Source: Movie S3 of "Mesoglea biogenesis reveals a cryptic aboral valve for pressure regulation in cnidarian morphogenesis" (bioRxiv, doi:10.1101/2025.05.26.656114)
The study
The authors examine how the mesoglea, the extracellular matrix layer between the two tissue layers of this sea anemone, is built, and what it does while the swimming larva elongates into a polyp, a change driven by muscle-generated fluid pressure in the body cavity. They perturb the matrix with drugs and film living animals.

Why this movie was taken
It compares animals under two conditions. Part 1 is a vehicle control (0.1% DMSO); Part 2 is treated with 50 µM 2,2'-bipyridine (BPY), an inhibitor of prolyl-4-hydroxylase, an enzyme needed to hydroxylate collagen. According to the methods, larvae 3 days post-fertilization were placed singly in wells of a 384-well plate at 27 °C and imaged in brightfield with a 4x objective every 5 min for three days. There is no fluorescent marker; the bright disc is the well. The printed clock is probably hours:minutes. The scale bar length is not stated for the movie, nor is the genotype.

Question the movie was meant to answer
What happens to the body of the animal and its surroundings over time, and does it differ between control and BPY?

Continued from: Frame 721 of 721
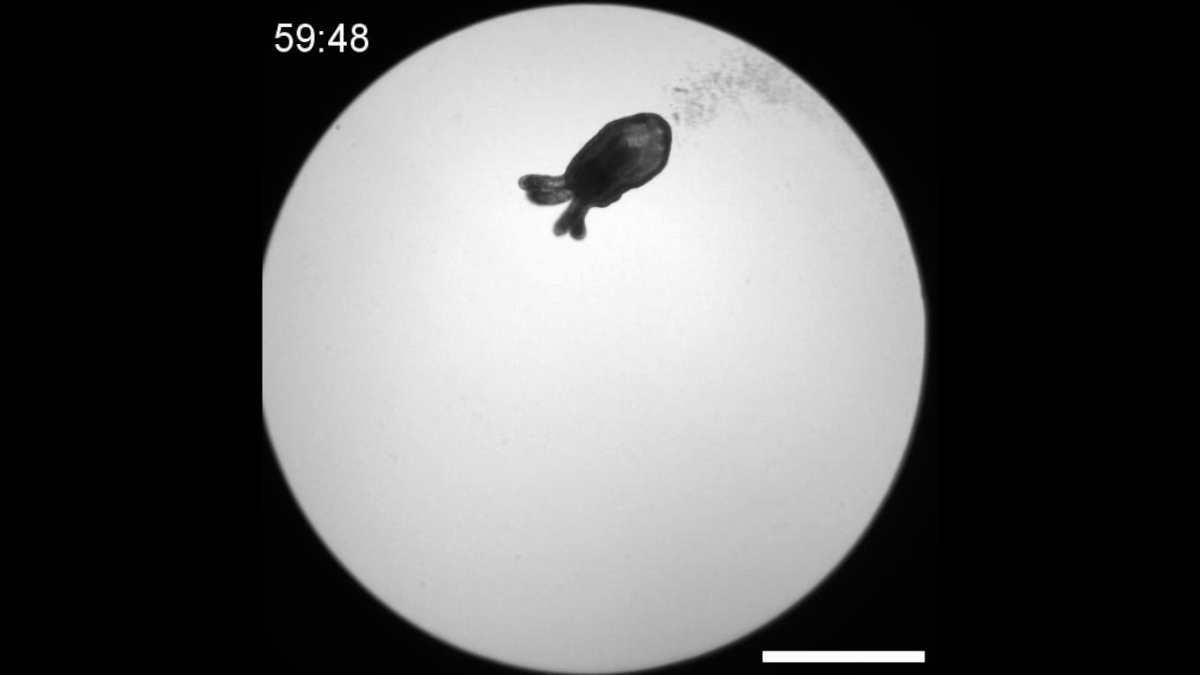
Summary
The polyp works as a hydrostat: muscle shortens the wall around a fluid-filled cavity, and the mesoglea probably carries much of the resulting load. The control is already a tentacled polyp at 00:00 and keeps a filled cavity through small posture changes. A whole-body squeeze between 10:36 and 10:48 widens its aboral chamber, and granules lie beyond the foot by 11:00. Three slow ring constrictions then travel to the foot between 12:00 and 14:36 without adding granules, and the chamber stays narrower to 20:00.

The BPY polyp, seen from 30:00, squeezes at 31:48 and recovers from 32:00 without obvious leakage. It shortens slowly, squeezes at 43:36 and stays smaller, with a faint wisp beyond the foot at 43:48. Abrupt clouds follow at 48:12, 52:24 and 57:12, with a smaller addition near 59:36. Outline or girth drops with each, and the body refills between the large ones. The dark streak near the foot is old debris, present from 30:00. Neither animal shows net elongation. The clock is best read as hours:minutes in 12-minute steps, since a matching clock in a companion movie spans the whole larva-to-polyp change.

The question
The movie answers this partly. Both polyps change shape through contraction and relaxation, and both probably release cavity contents aborally without visible rupture. For the control, compare frame 251, with no patch, with frames 257, 313 and 391. For BPY, frames 441 and 591 show squeezes without a cloud; frames 603 and 605, 645 and 647, and 693 and 695 bracket the three main releases.

The control shows one release in 20 hours. The BPY animal shows at least three in about nine, its cloud is larger, its tentacles are shorter and its projected outline ends roughly a quarter below its value at 30:00. A BPY animal in a companion movie also becomes short and stout after a squeeze near 37:40. One animal per condition here, unmatched clock windows and no view of an opening or of collagen mean that a drug effect is not established.

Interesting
1. The BPY polyp seems to run fill-and-release cycles, 4 to 5 hours apart, refilling to a similar outline before each abrupt loss. Strong contraction is not enough: squeezes at 31:48, 46:48 and 58:00 add no cloud. An outlet that opens at a threshold of filling or pressure would fit, as would a breach that repeatedly heals. Confidence is moderate in the cycles, low in the threshold. Cavity pressure recording with controlled inflation would test it.

2. The control's aboral wall can pinch itself shut in rings, and no comparable constriction is seen in the BPY animal. Circular muscle there might close an outlet, and its failure might allow repeated leakage; alternatively the waves are only peristalsis after the squeeze. Confidence is low. Dye injected into the cavity, with fast imaging of muscle and matrix at the foot, could separate these.

3. BPY tentacles stay near 100–210 µm, whereas the control's longest reaches about 480 µm. Weak matrix, reduced growth, lower pressure or stage could explain this. The difference is clear in this pair, its cause is not. Measure relaxed, stage-matched tentacles in many animals, with cell proliferation and drug washout, and compare another collagen perturbation.

